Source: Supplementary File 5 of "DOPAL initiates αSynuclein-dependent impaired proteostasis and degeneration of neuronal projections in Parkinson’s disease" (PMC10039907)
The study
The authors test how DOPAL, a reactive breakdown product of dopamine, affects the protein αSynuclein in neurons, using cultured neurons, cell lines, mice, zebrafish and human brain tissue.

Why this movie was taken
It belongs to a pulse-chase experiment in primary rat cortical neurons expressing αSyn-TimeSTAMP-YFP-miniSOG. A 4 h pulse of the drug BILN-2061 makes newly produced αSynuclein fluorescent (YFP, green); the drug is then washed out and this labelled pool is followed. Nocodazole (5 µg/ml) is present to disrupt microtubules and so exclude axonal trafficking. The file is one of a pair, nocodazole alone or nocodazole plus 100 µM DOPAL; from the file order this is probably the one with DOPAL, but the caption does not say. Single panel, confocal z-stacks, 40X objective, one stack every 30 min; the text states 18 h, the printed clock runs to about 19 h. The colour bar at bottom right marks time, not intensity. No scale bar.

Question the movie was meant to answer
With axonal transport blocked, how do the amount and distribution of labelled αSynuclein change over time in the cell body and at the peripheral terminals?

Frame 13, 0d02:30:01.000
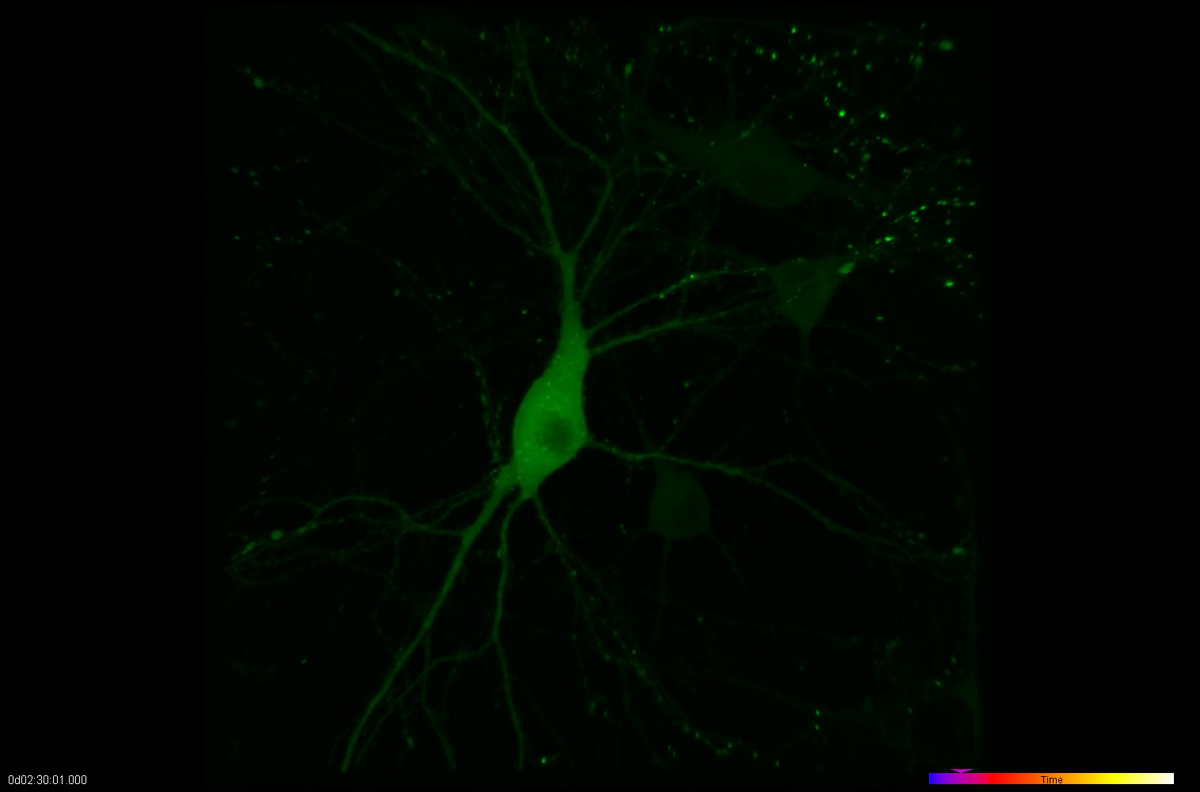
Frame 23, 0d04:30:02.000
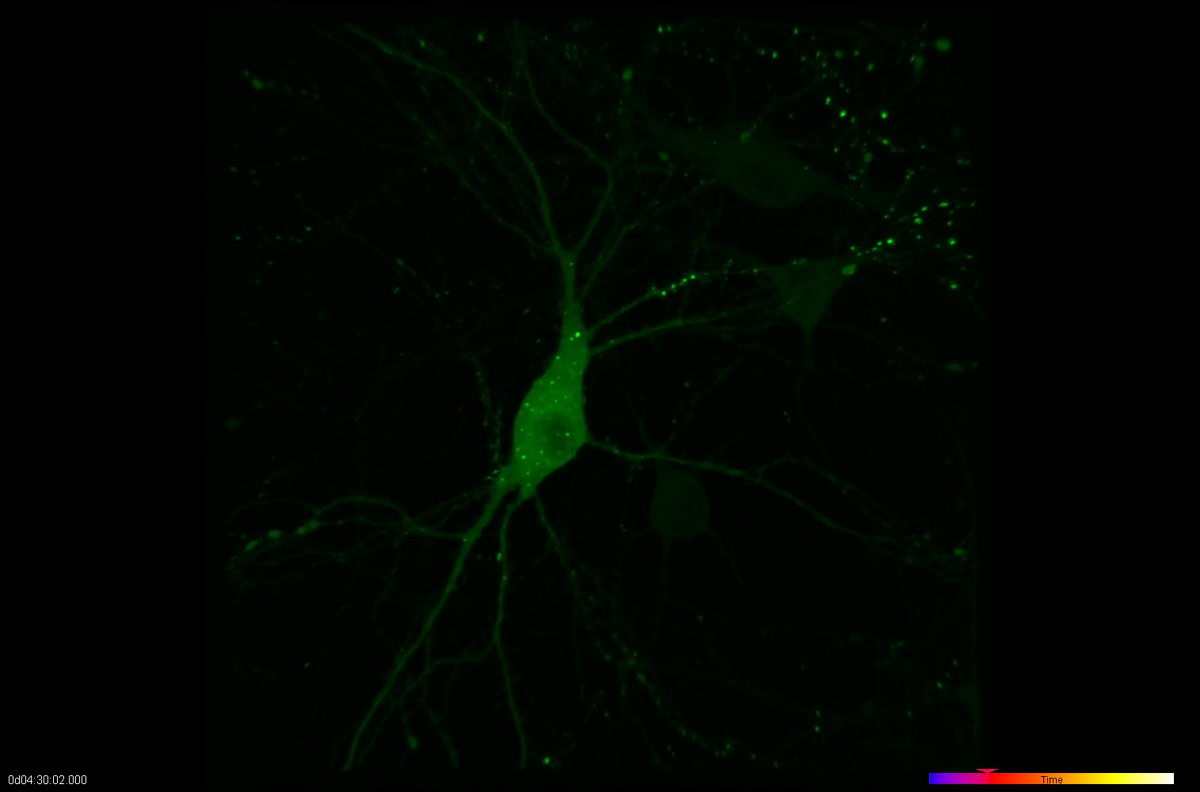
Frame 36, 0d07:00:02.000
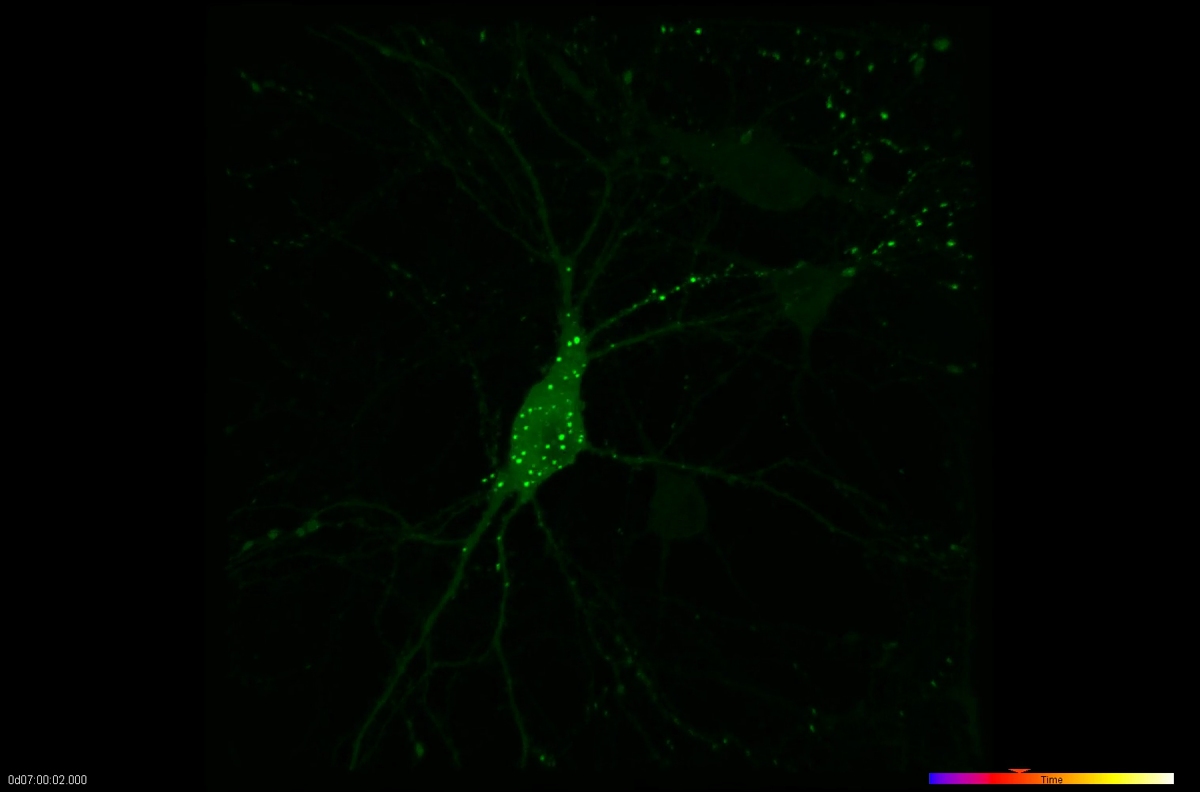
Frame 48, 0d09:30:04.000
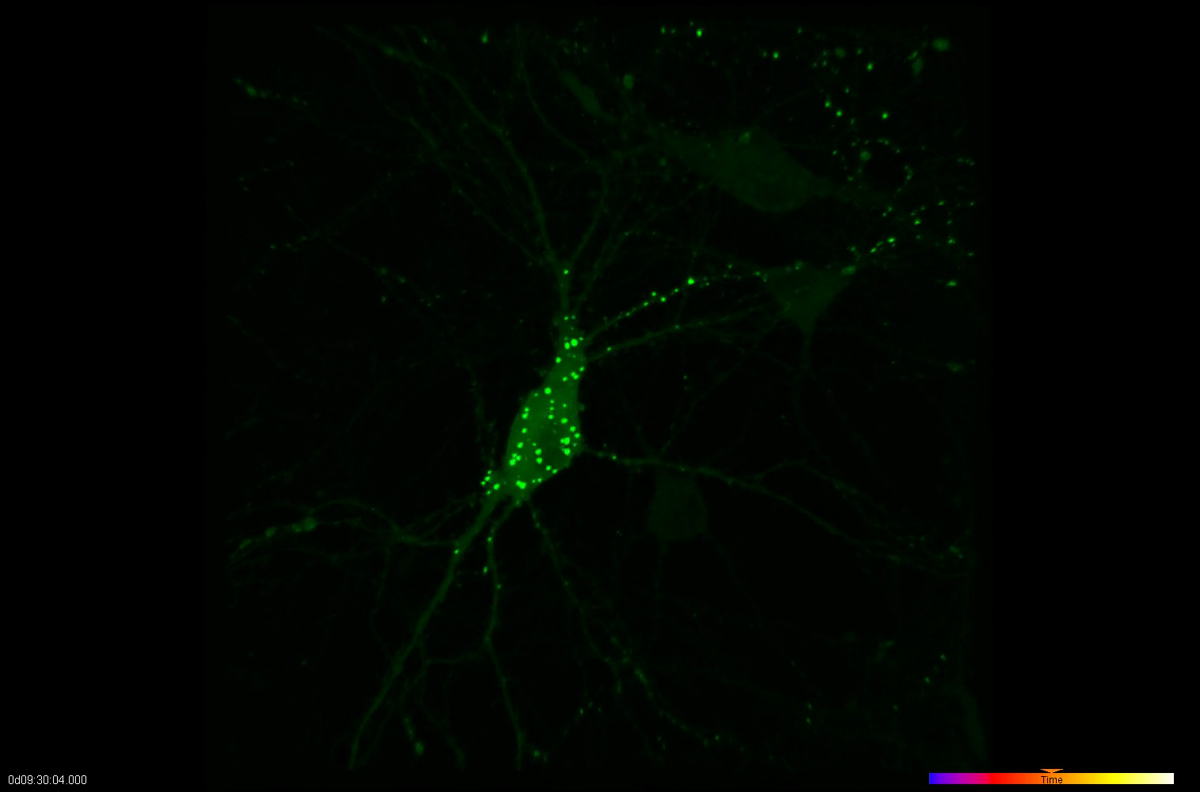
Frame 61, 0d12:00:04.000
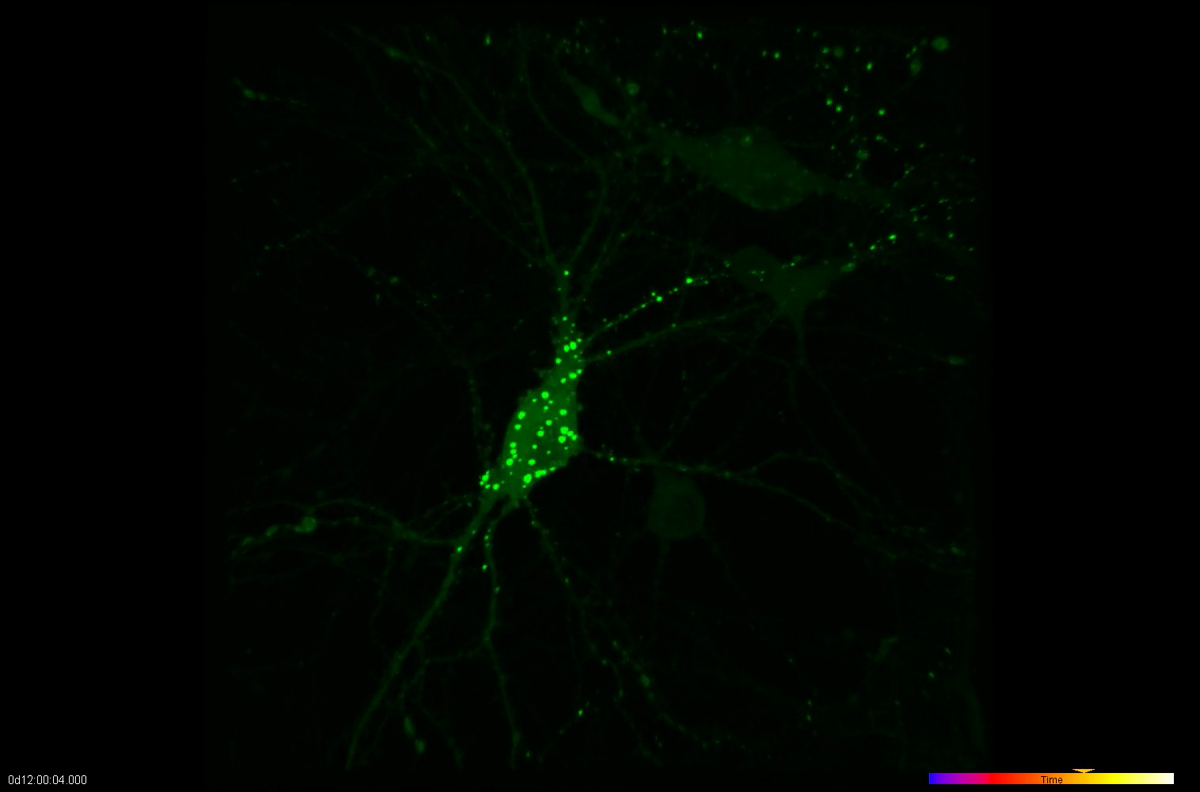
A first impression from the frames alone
ΑSynuclein bodies form, grow and coarsen while the soluble pool stays and later recovers. Frames: fine puncta seen by 2.5 h become dozens of similarly sized, scattered bodies by 7 h. They then become larger with fewer small ones between them. The cytoplasm dims at first but is never emptied, and it rebrightens after 12 h while the bodies persist. Knowledge: a near-synchronous start, growth and then coarsening above a lasting dilute pool is expected of phase separation, and αSynuclein can do this in other systems. Inference: the bodies could be condensates or gels. Endolysosomal capture with homotypic fusion would look similar, and nocodazole scatters such organelles. miniSOG makes singlet oxygen under blue light, so imaging itself could also cross-link the tagged protein. The persistent soluble pool is the unusual part, because seeded aggregation usually depletes it, although late labelling could refill it here.

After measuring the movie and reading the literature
Α-Synuclein gathers into growing blobs in one neuron
In one rat neuron filmed with a dopamine breakdown product and a microtubule blocker, freshly labelled α-synuclein gathers over hours into dozens of round bodies that grow, while the evenly spread protein around them dims by about a third and then brightens again; the movie cannot tell whether the bodies are droplets, clumps or swollen compartments.

Untested first: nothing in this single-channel movie can say whether the bodies have a membrane or are liquid, and there is one movie of this condition.

Seen, in 1 of 4 somata: a smoothly labelled soma develops round bodies from about 4-5 h. By a strict detector there are 10 at 5 h, 34 at 9 h, then 23-28, with large ones rising from 3 to 13-15 and small ones falling from 13 to 3-5. More sensitive counts do not fall until 19 h, so growth is secure but coarsening only partly supported. Soluble signal falls 36% from its early peak and returns. All three dimmer neighbours gain faint late spots that may lie in overlying processes.

In the three control movies, 8 somata, none fills with such bodies in overview. That contrast is by eye: spot density and area do not separate all controls from this cell, only two were viewed closely, and one DOPAL-only soma gains bright spots late. I therefore do not claim that both drugs are required.

Phase separation is not established. Shape, delay and a lasting dilute pool fit it. Against, in this one cell, the soluble level moves down and up while the bodies' share stays flat, about 20-25%, a clipped lower bound; no fusion was demonstrated. The late rebrightening also occurs in untreated and DOPAL-only cells, though not in the nocodazole-only average, so it need not depend on the bodies.

I prefer, by inference, trapping in endolysosomal or autophagic compartments: the paper's electron microscopy places αSynuclein there under DOPAL, without nocodazole. It places some there in untreated cells too, and YFP should dim in acid, which are weaknesses. Cross-linked aggregates stranded without microtubules are a close rival. Light damage alone is unlikely, as the other movies use the same probe.

The paper prints this very neuron with its bodies in Fig. 4b and plots the dip and partial rise of total soma signal over 23 cells in Fig. 4c, but the passages read do not analyse the bodies. The nearest condensate work, αSyn-YFP with VAMP2 in HeLa cells, has the FRAP, fusion and hexanediol tests missing here. What remains is a one-cell time course separating bodies from soluble protein. Membrane markers, photobleaching and electron microscopy of this condition, in more cells, would decide.

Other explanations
(1) DOPAL-cross-linked cytosolic aggregates that cannot be gathered into one aggresome, about 25%. For: DOPAL makes αSynuclein oligomers and non-covalent aggregates in solution (PMC5233976); nocodazole blocks aggresome formation of another protein (PMC4504077, opening only). Against: smooth round growth, at limited resolution. 
(2) Condensates or gels, about 15%. For: round shape, delayed onset, lasting dilute pool, and by the strict detector fewer small and more large bodies. Against, in 1 cell: total count does not fall by sensitive detectors until 19 h; no fusion event was demonstrated; the dilute level is not held at one value (63 back to about 90 with flat body share); an untreated soma starts brighter, 113, without filling with such bodies. Unlabelled protein, changed solubility and differing display scales weaken the last two points. 
(3) miniSOG light damage as sole cause, about 5%: the three other movies use the same probe and do not show somata filling with bodies; an interaction with DOPAL was not tested. 
(4) Projection of boutons or overlying axons, or saturation, about 5% for the main soma: saturation inflates size but not onset; this rival is live for the neighbours and for control spots. 
Late soluble recovery: residual or late labelling or slower decay; untreated and DOPAL-only cells also rebrighten (Fig. 2d), so it need not depend on the bodies. The nocodazole-only average does not rebrighten (Fig. 4c), which goes against a labelling effect common to all conditions.

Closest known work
Nearest: the source, PMC10039907 (opened): same neuron and total-signal curve; puncta and endolysosomal αSynuclein under DOPAL without nocodazole. What is left as new is only the time course, in 1 neuron, of somatic bodies versus soluble pool. Also PMC11322000 (opened): αSyn-YFP condensates in HeLa cells with VAMP2, with fusion, fast FRAP and hexanediol dispersal; no DOPAL or nocodazole, and it has the tests lacking here. PMC8936469 (opened): live growth in number and volume of light-induced αSynuclein aggregates in HEK-293T cells; CRY2-driven. PMC5233976 (opened): DOPAL-αSynuclein oligomers and aggregates in solution; passages read show no live growth in somata. PMC11063037 (opened): FRAP of αSyn-YFP inclusions in C. elegans. PMC4504077: title and opening only.

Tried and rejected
Spot measures as a control test: the relative detector gave at most 16 spots in each of 8 control somata against 21-45 in the main soma from 5 h, but main and control somata differ in size. Per area the untreated lower soma (15 spots in 2,540 px) and the nocodazole-only soma (9 in 905 px) equal or exceed the main soma (45 in 6,940 px); spot area reached 0.15 and 0.21 there against 0.16-0.29 in the main soma from 7.5 h. Close views show few spots near the nocodazole soma, fading with it, and tiny puncta in the central DOPAL-only soma. The left DOPAL-only soma rises from spot area 0.018 and contrast 20 (10 h) to 0.105 and 166-177 (20-22.5 h), which may be overlying boutons or the same process without nocodazole; not resolved. LoG sizes were useless before 5 h, and track ends could not separate fusion, ripening and overlap at neighbour spacings of about 4-11 px. Ring-like looks at high gain were not hollow at normal gain. Growth exponents were not fitted because cores saturate.

